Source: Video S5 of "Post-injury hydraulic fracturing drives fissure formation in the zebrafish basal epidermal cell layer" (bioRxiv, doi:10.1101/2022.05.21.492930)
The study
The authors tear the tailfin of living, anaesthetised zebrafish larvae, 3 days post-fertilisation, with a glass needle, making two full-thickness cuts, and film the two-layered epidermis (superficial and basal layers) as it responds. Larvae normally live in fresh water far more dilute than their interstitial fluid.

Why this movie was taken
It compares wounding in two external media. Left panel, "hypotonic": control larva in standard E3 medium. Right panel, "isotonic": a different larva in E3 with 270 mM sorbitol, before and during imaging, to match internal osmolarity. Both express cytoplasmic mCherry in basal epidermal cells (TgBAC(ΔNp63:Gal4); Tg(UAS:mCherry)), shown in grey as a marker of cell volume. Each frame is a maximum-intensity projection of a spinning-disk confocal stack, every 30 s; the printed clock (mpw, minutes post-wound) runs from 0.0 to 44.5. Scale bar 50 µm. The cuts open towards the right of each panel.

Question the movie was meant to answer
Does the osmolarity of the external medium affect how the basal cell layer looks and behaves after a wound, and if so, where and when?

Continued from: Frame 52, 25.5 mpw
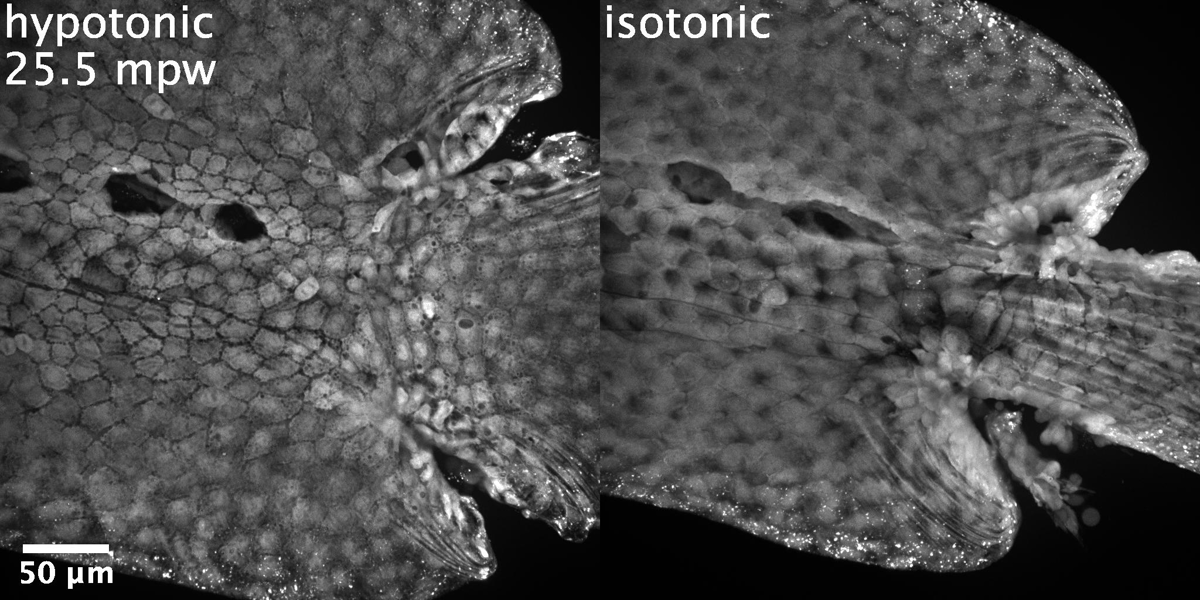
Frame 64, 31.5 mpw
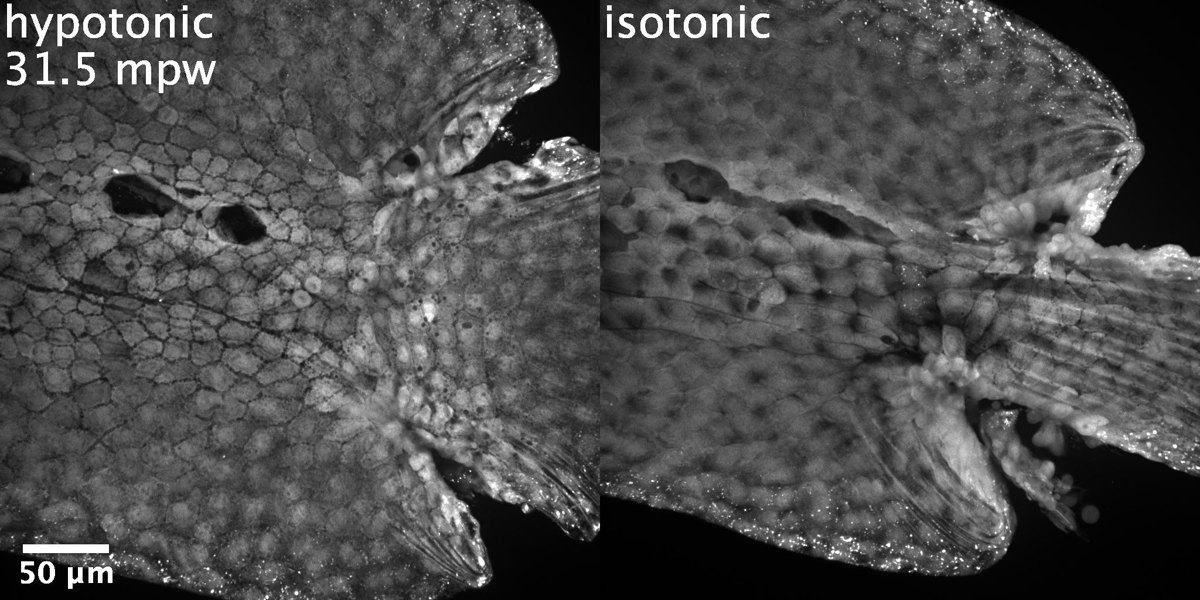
The hypotonic larva's basal layer keeps recovering slowly, and one of its basal cells divides. The bright, rounded cell between the cut apices furrows across its middle at about 26.5–27.5 mpw and is two touching, round daughters by 29.5, so the separation wave did not prevent mitosis in a cell that had stood alone in a wide gap. Its rounding, unlike that of its neighbours, was therefore probably mitotic and should not be read as swelling or extrusion. Cells at the tongue's base stay joined, and the pocket at the upper flap's root shrinks further as surrounding cells close in, probably through continued spreading or contraction. Both cuts widen outward as the flaps swing back. Fine seams still mark polygonal cells along the midline, with hardly any further thinning, so contacts there recover last or some fluid lingers. No further separation front appears in view.

In the isotonic larva, change stays at the wound: plump basal cells around the lower apex shift and bulge, while the enclosed gap at the upper flap's root stays about the same size. These cells are probably still rearranging or relaxing after the tear. The rest of its layer stays cohesive past 30 minutes, which weakens the idea that sorbitol merely delays the wave by a few minutes, though this remains one larva per condition.

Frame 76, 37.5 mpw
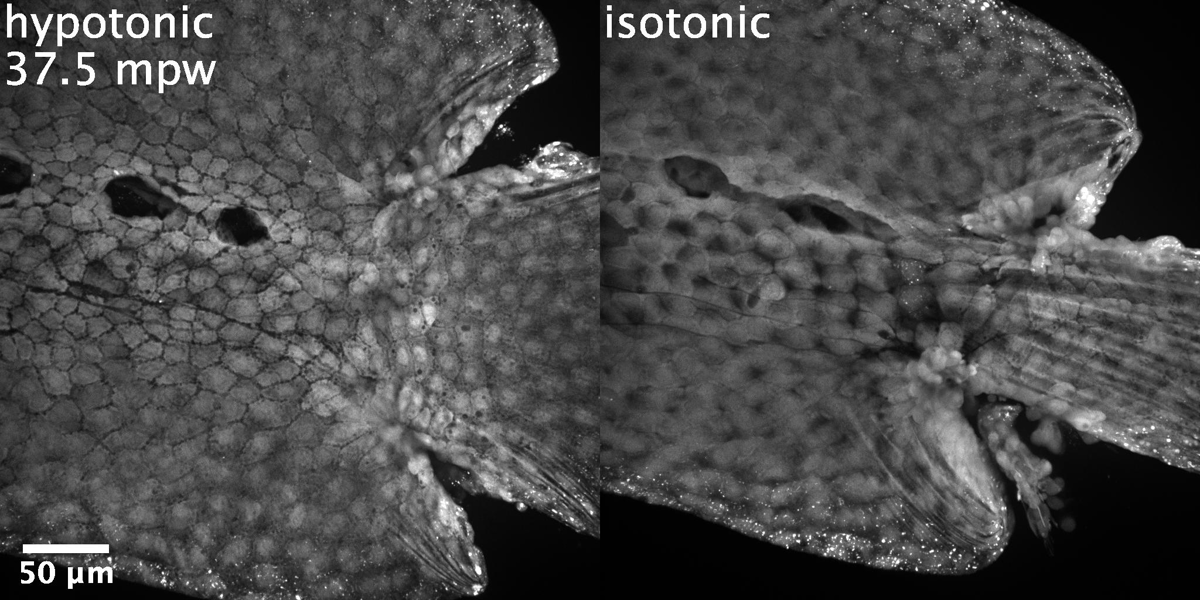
The hypotonic larva's basal cells now close the pocket at the root of the upper flap: it shrinks from 31.5 mpw and is gone by about 36, with basal cells meeting where it lay. Spreading, contraction or both probably drew them together. The pocket had opened only after the wound, as the layer pulled apart, so this repairs a secondary tear. It does not seal the upper cut, whose outer wedge is still widening in view as the flap swings away. Its closure comes long after the tongue's basal cells regained contact, so the separation could reverse while the pocket was open. The two daughters of the divided cell flatten and dim by about 34.5 mpw, beginning to rejoin the sheet. Midline seams barely change, so the last part of recovery is very slow, or those cells are settling with slightly wider spaces than before.

The isotonic larva keeps a small gap at the root of its upper flap. At the lower apex, the plump cells gather into a tighter cluster of rounded, bulging bodies, probably through local contraction, blebbing or extrusion of damaged cells. Farther away its layer stays cohesive, with no delayed wave.

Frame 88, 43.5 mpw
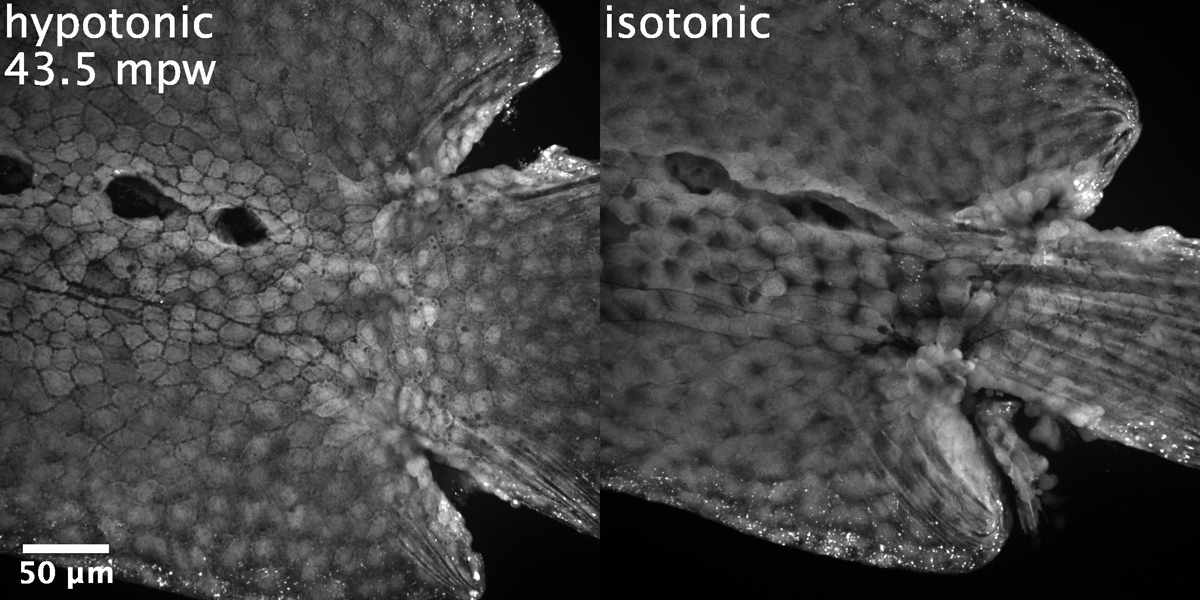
The hypotonic larva's basal layer has settled into a near-steady state. The pocket at the upper flap's root stays closed, the tongue remains continuous and the midline seams scarcely change in six minutes. Both cuts nevertheless remain open outside their rejoined inner ends, and the upper one still widens slowly. A covered inner margin seems enough for the layer to stay cohesive, with slow final recovery or slightly wider resting spaces along the midline.

The isotonic larva still has local activity. At the tongue's base, an elongated basal cell whose tip already bulges pulls away from its neighbour: a small dark gap is visible by about 41.0 mpw and widens by 42.5–43.5. The facing edges draw back and brighten and the bulge rounds into a bleb-like knob, while the cell's far end stays in place. It probably lost adhesion under tension and contracted locally, though damage or early extrusion is possible; the brightness may simply reflect a thicker cell in projection. The loss of contact does not spread through the layer. The cluster at the lower apex keeps its bulging, lobed form, and the upper gap persists.

In this pair, then, wounding alone causes local gaps and shape changes, while only the larva in E3 shows a travelling separation, opening and largely closing near the wound mainly within the first 20 minutes.

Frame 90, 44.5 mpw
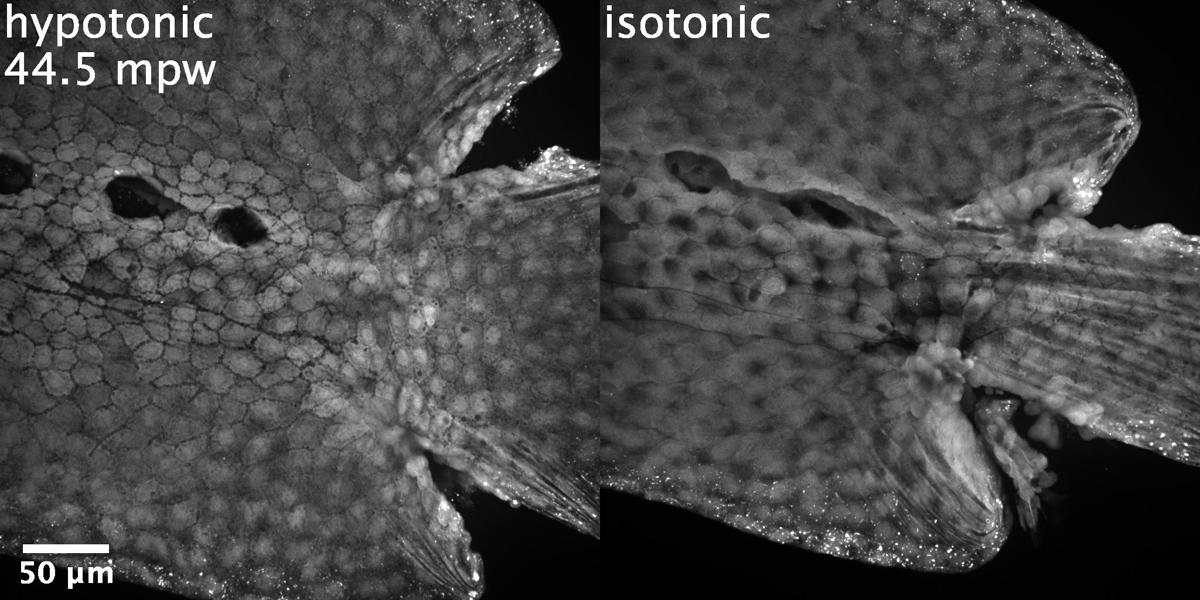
Neither larva's basal layer visibly enters a new phase in this last minute. In the hypotonic larva, the tongue stays continuous, the pocket at the upper flap's root stays closed and both cuts remain open wedges. The fine midline seams neither widen nor close, so any remaining recovery is too slow to see here. In the isotonic larva, the basal cell that lost contact at the tongue's base keeps its rounded knob, with the dark gap still beside it. That loss of contact is still local. The lobed cluster at the lower apex shifts only slightly, and the small gap by the upper flap stays open.

The recording therefore ends with both layers largely cohesive near the wound. The lasting trace in E3 is subtle: deep along the midline, seams that were absent at the start remain nearly as distinct as at their peak. The main effect of the medium lies in the early travelling separation. Water entry through the breach remains a likely requirement, with cell contraction a possible partner, but fluid movement, tension and cell volume were not measured here, and this is one larva per condition.

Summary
Superficial cells seal the larval skin, and basal cells beneath form a cohesive sheet. A full-thickness tear exposes that sheet to the external medium. In E3, basal cells converged on the cuts within 1.5 min, and from 1.0–2.5 mpw they lost contact, first at the tongue's base. Separation then moved into the fin along the midline at roughly 17 µm/min, weakening with distance, and left the field by about 13 mpw. The outer tongue was clearly closing by 11.5 mpw, cells between the apices by 15.0, and the tongue's base by 19.5–25.5; deep midline seams persisted to the end. The cuts first narrowed, then parted again and stayed open. A pocket that tore open at the upper flap's root at about 7.5 mpw closed by about 36. One rounded cell divided at 26.5–29.5 mpw. Water entry and cell contraction probably drove the wave together.

In sorbitol, flaps bent and shortened, cells elongated around the lower apex, the upper flap's tip met the tongue, and slits opened locally, but no wave crossed the layer through 44.5 mpw. Tearing, tension and limited cell movement probably explain these changes.

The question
The movie answers the appearance part clearly, the cause less so. Only the larva in E3 shows widespread loss of basal-cell contact, starting beside the wound by 2.5 mpw, obvious at 4.0 and crossing the visible midline by about 13. It reverses near the wound but leaves fine seams deep along the midline at 44.5. The isotonic layer stays cohesive at the same times, apart from local slits. Early convergence is faster in E3, but isotonic cells by the lower apex keep shifting for longer, which fits earlier work in which sorbitol slowed but did not abolish migration (PMC7721437). One larva per condition, different tear geometry and projected mCherry limit this pair. Another control larva of the study shows the same wave, which makes it unlikely to be a quirk of one fish. Sorbitol leaves external sodium chloride low, so the difference points to osmolarity rather than salt.

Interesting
1. Separation runs farthest along the midline, while flap cells farther from the cuts stay packed. In other larvae of the study, dextran from the medium fills the seams, so they hold external fluid, and blocking myosin II keeps separation close to the wound. Fluid entry and contractility thus both seem needed. Dextran with a tension reporter would show which leads the front.

2. The tongue's base opens first but recovers later than the outer tongue and the cells between the apices, and before the upper pocket closes. Recovery may depend on local tension and drainage. The order is clear here, though geometry may set it. Single cuts, laser release of tension and sorbitol added mid-wave would separate these.

3. In E3, round mCherry-free vesicles appear in basal cells by the wound from about 11.5 mpw, and one reaches about 8 µm before shrinking. In another larva such vesicles carry a PI3P marker, so they are probably endosomes that take up fluid as gaps close. Whether they restore volume or clear the spaces is open; dextran uptake with macropinocytosis blocked would test it.

4. A basal cell isolated by wide gaps rounded fully, divided and began to re-spread. It shows viability through the separation; whether rounding was triggered by the wound or coincidental needs counts of mitoses in many larvae.

